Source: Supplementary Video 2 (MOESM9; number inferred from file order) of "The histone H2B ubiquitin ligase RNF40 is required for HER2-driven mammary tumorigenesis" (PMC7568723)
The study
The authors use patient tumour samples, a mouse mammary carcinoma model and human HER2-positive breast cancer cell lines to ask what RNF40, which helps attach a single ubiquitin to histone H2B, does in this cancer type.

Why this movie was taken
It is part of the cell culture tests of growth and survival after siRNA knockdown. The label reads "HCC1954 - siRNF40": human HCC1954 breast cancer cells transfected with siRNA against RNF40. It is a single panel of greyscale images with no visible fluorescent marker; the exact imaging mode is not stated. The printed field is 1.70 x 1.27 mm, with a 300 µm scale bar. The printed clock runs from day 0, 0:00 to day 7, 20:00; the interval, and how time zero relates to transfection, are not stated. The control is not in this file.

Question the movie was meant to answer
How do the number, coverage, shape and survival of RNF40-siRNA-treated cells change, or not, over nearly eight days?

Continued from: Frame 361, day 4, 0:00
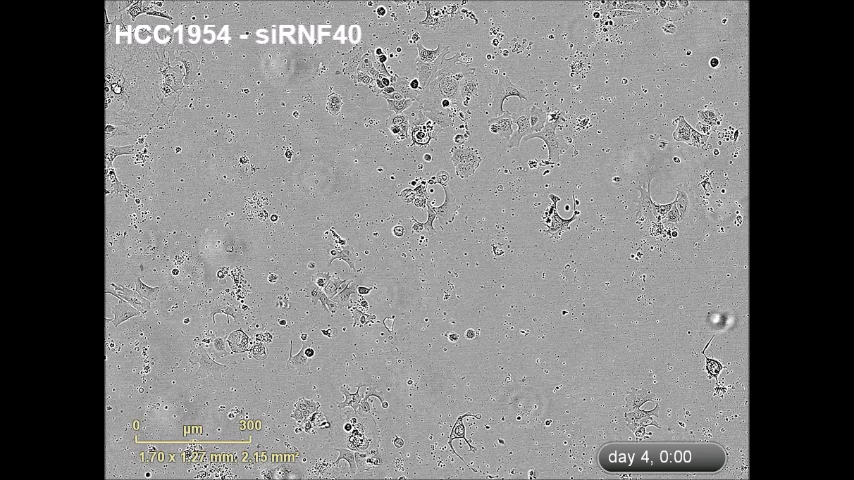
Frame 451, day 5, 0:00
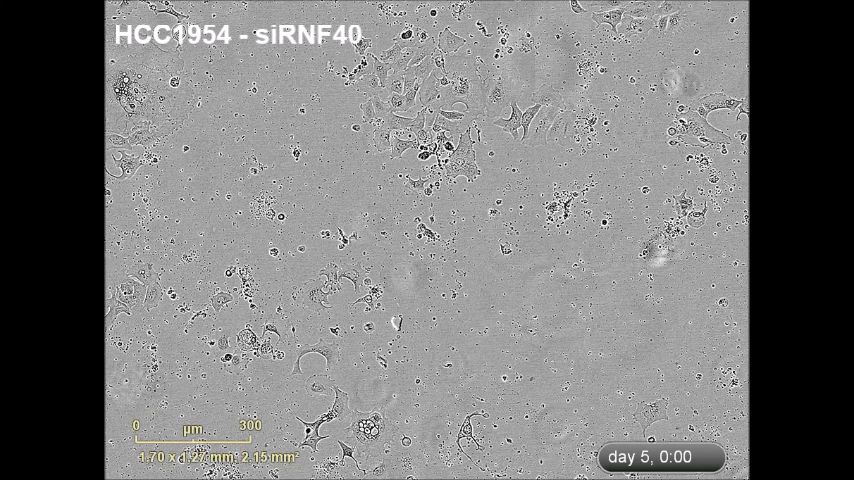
Surviving cells rebuild the upper island, so the net loss I described for the previous day no longer holds there. Over this day its scattered flat cells and dense spheres give way to a broad cobblestone sheet, mostly after 10:00. Division probably contributes: just left of the island, one compact cell spreads by 4:00, then shows two lobes with a boundary between them by 8:00 and two nucleated halves by 16:00. They are gone from that spot by day 5, either joining the sheet or lost. Below the island, a single granular patch resolves by 6:00 into several flat cells with clear borders, either packed cells spreading out or recent daughters.

Elsewhere tension and death still win. The central crescent alternates between arc and spiky star, then collapses to debris by 20:00, and the large right-hand crescent group shrinks to a small remnant. A broad cell near the bottom, which already held vesicles when the day began, enlarges them into a prominent cluster, perhaps stress vacuoles or engulfed debris. This regrowth could come from cells that escaped knockdown, from fading siRNA or from cells that tolerate RNF40 loss; the movie cannot distinguish these.

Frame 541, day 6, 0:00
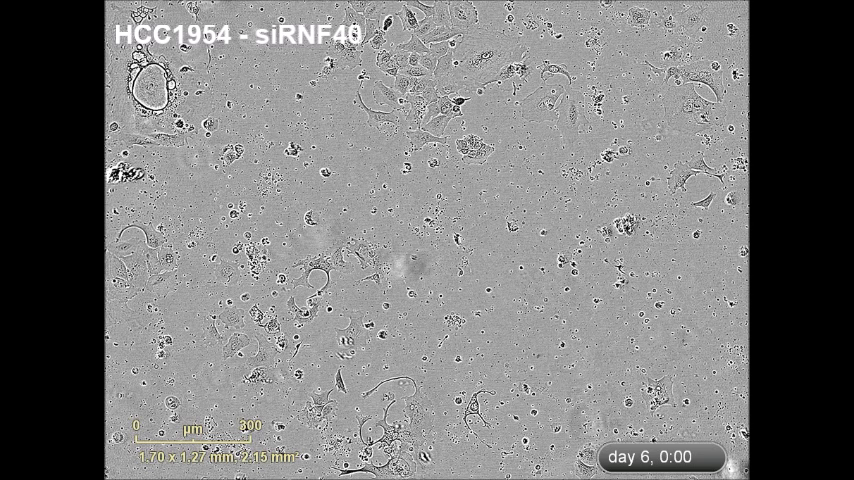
The surviving cells hold ground rather than extend the recovery. The upper island opens crescents along its left edge from about 8:00 and regains close cobblestone contacts by day 6; the left-hand group passes through dense bodies, then shows more flat, nucleated cells, from re-spreading, division or both.

A giant, thin cell at the upper left meanwhile accumulates vacuoles. A cluster of small vesicles enlarges from about 8:00, surrounds a large central compartment by 16:00, and ends as one roughly 100 µm long with smaller vesicles at its rim. What is probably the same cell formed two smaller vacuoles late on day 1 and had lost them by the middle of day 2, so swelling recurs and can reverse. Swelling and fusion probably drive this, as in failed endosome or macropinosome recycling, which favours fluid-filled vacuoles over engulfed debris here. The cell's flat skirt persists, so it is stressed but attached.

The vesicle-filled bottom cell gives way to wide rings, then contracted arms. Between 18:00 and 0:00 remnants move across the field, so the scattered spheres need not be new deaths. RNF40's role remains untested.

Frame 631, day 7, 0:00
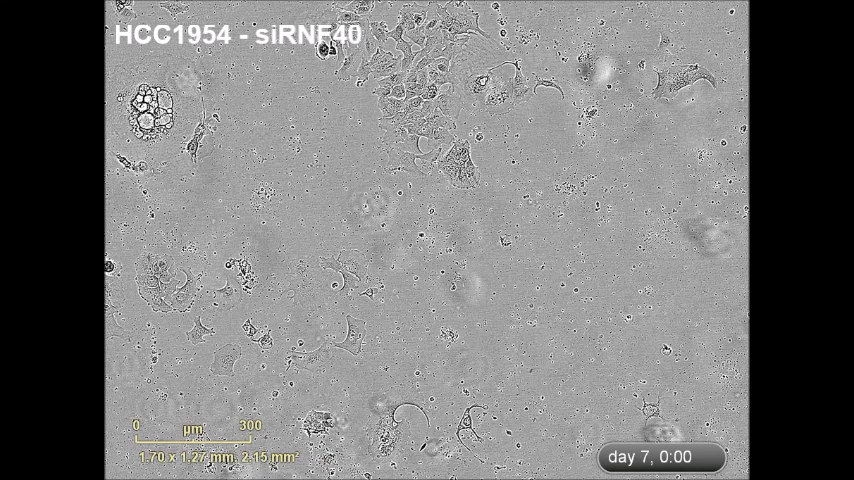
The surviving cells now split between a consolidating upper island and failing outliers. Dark round cells, including a touching pair, appear at the island's lower right edge by 4:00, and by 16:00 flat cobblestone cells hold that edge. By day 7 the sheet is closely packed, so division probably contributes alongside re-spreading. Below it, a lobed, granular clump that could have passed for dying flattens by 4:00 and stays broad. Two flat cells right of the island vanish by 8:00, and the right-hand star-shaped group by 16:00, probably through anchorage failure or death.

The giant cell's vacuole does not keep swelling: it shrinks by 4:00 and gives way by 16:00 to many smaller vesicles, then to fewer, larger ones. My fusion-driven account was therefore incomplete; fission, fluid loss and renewed fusion probably alternate.

Most loose spheres disappear within the first four hours, perhaps in a medium change, so clearing is not evidence of less death. RNF40's role remains untested.

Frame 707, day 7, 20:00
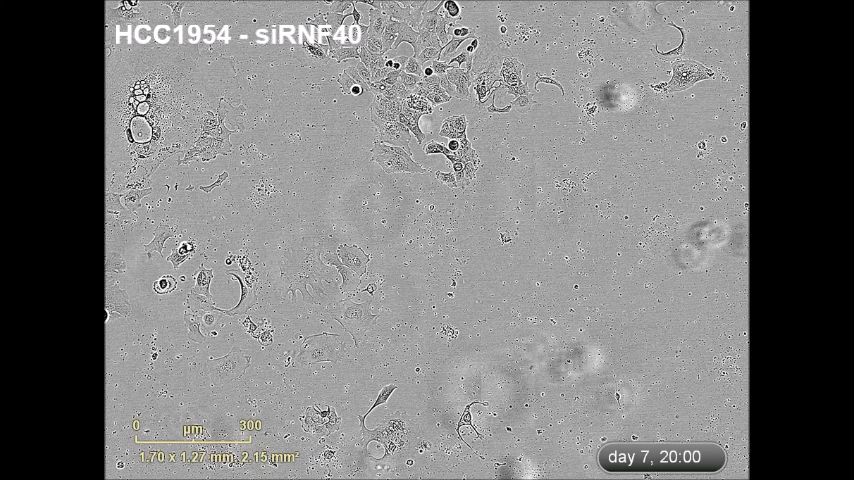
The surviving cells end the movie in renewed turnover, as contraction reopens groups that had briefly held together. The granular clump below the upper island draws into a narrow body by 2:00, spreads into a broad cobblestone patch by 6:00, then opens between 16:00 and 20:00 into contracted cells and dense spheres. The left-hand group widens into rings by 10:00 and separates by 16:00. The bottom crescent stretches until 12:00, then becomes a spindle on a thin tail, as if one anchor failed and the arc recoiled.

The upper island persists, but its dark round cells, some in touching pairs, could be mitotic or dying. The giant cell stays attached, its vacuoles now a column with one dominant compartment.

The bottom armed cell has kept its outline since day 2, and the lone crescent right of the island since about day 6. Both are as static as lodged debris, so dead remnants are likelier than cells in balanced tension. After nearly eight days most substrate remains bare, while the matched control-siRNA field is about nine-tenths covered. That contrast ties the poor net growth to the RNF40 siRNA, as far as one field of each can, and impaired survival probably contributes.

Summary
HCC1954 cells depend on adhesion, division and survival signals, with HER2 known to support the last two. RNF40 helps place the H2B ubiquitin mark that sustains some gene expression; neither protein nor mark is measured here. The sparse, mostly attached cells first spread, divide and build cobblestone islands: covered area grows by about a quarter on day 0, and one isolated cell gives rise to about ten by day 1, 10:00, probably by division. From about day 1, 14:00 growth stalls: contacts open, cells bend into crescents, and dense rounded bodies rise to about twice the number in the control field, many blebbed as in apoptosis. Actomyosin tension probably outpulls adhesion, but cells repeatedly re-spread, so rounding alone does not mean death. By day 3 the groups are fragments, which thin further by day 4. Survivors rebuild the upper island late on day 4 and pack it by day 7, probably partly by division, while outliers fail. At day 7, 20:00 most substrate remains bare.

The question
Together with its matched control, the movie largely answers. Here covered area rises from about one sixth of the field to about one quarter by day 1, 12:00, then stalls, and is about one fifth at the end; debris inflates the middle values. The control siRNA field, starting somewhat denser at about one quarter, also stalls on day 0 but then fills to about nine tenths. So the knockdown cells attach and divide at first but do not sustain expansion. Death and detachment are visible; whether division also slows was not measured. In colorectal cancer cells, RNF40 knockdown cut confluence by raising caspase 3/7 activity and apoptosis without changing the cell cycle (PMC6604314). Crescents, rounding and turnover also occur in the control, so they are not specific. Each condition is one field; cells were not counted and some float away. Firm cause needs replicates, a knockdown measurement and a death marker.

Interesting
1. Crescents and rings form and relax within hours, were present at time zero and appear in the control, so they are probably this line's habit. Contractility may exceed adhesion. The reversibility is clear; the mechanism is a guess. Test: image myosin and focal adhesions, add a ROCK or myosin inhibitor, and measure crescent frequency against control siRNA.

2. A giant, thin cell at the upper left builds two vacuoles late on day 1, loses them on day 2, then builds a larger one, about 100 µm long at day 6, while attached. Vacuolated cells also occur in the control, so RNF40 loss is not needed. This could be macropinosome or endosome swelling, perhaps in a polyploid cell; blocked endolysosome fission gives reversible vacuoles in other cancer cells (PMC10803372). Test: dextran uptake, LAMP1 and DNA staining, and a PIKfyve activity check.

3. One island regrows while the right third of the field nearly empties, from about a quarter covered on days 1–2 to under a tenth. Survivors may have escaped knockdown, regained RNF40 as siRNA faded, or gained from contacts. Local regrowth is fairly certain; its cause is unknown. Test: stain survivors for RNF40 and H2B ubiquitin, track lineages, and use inducible knockout.

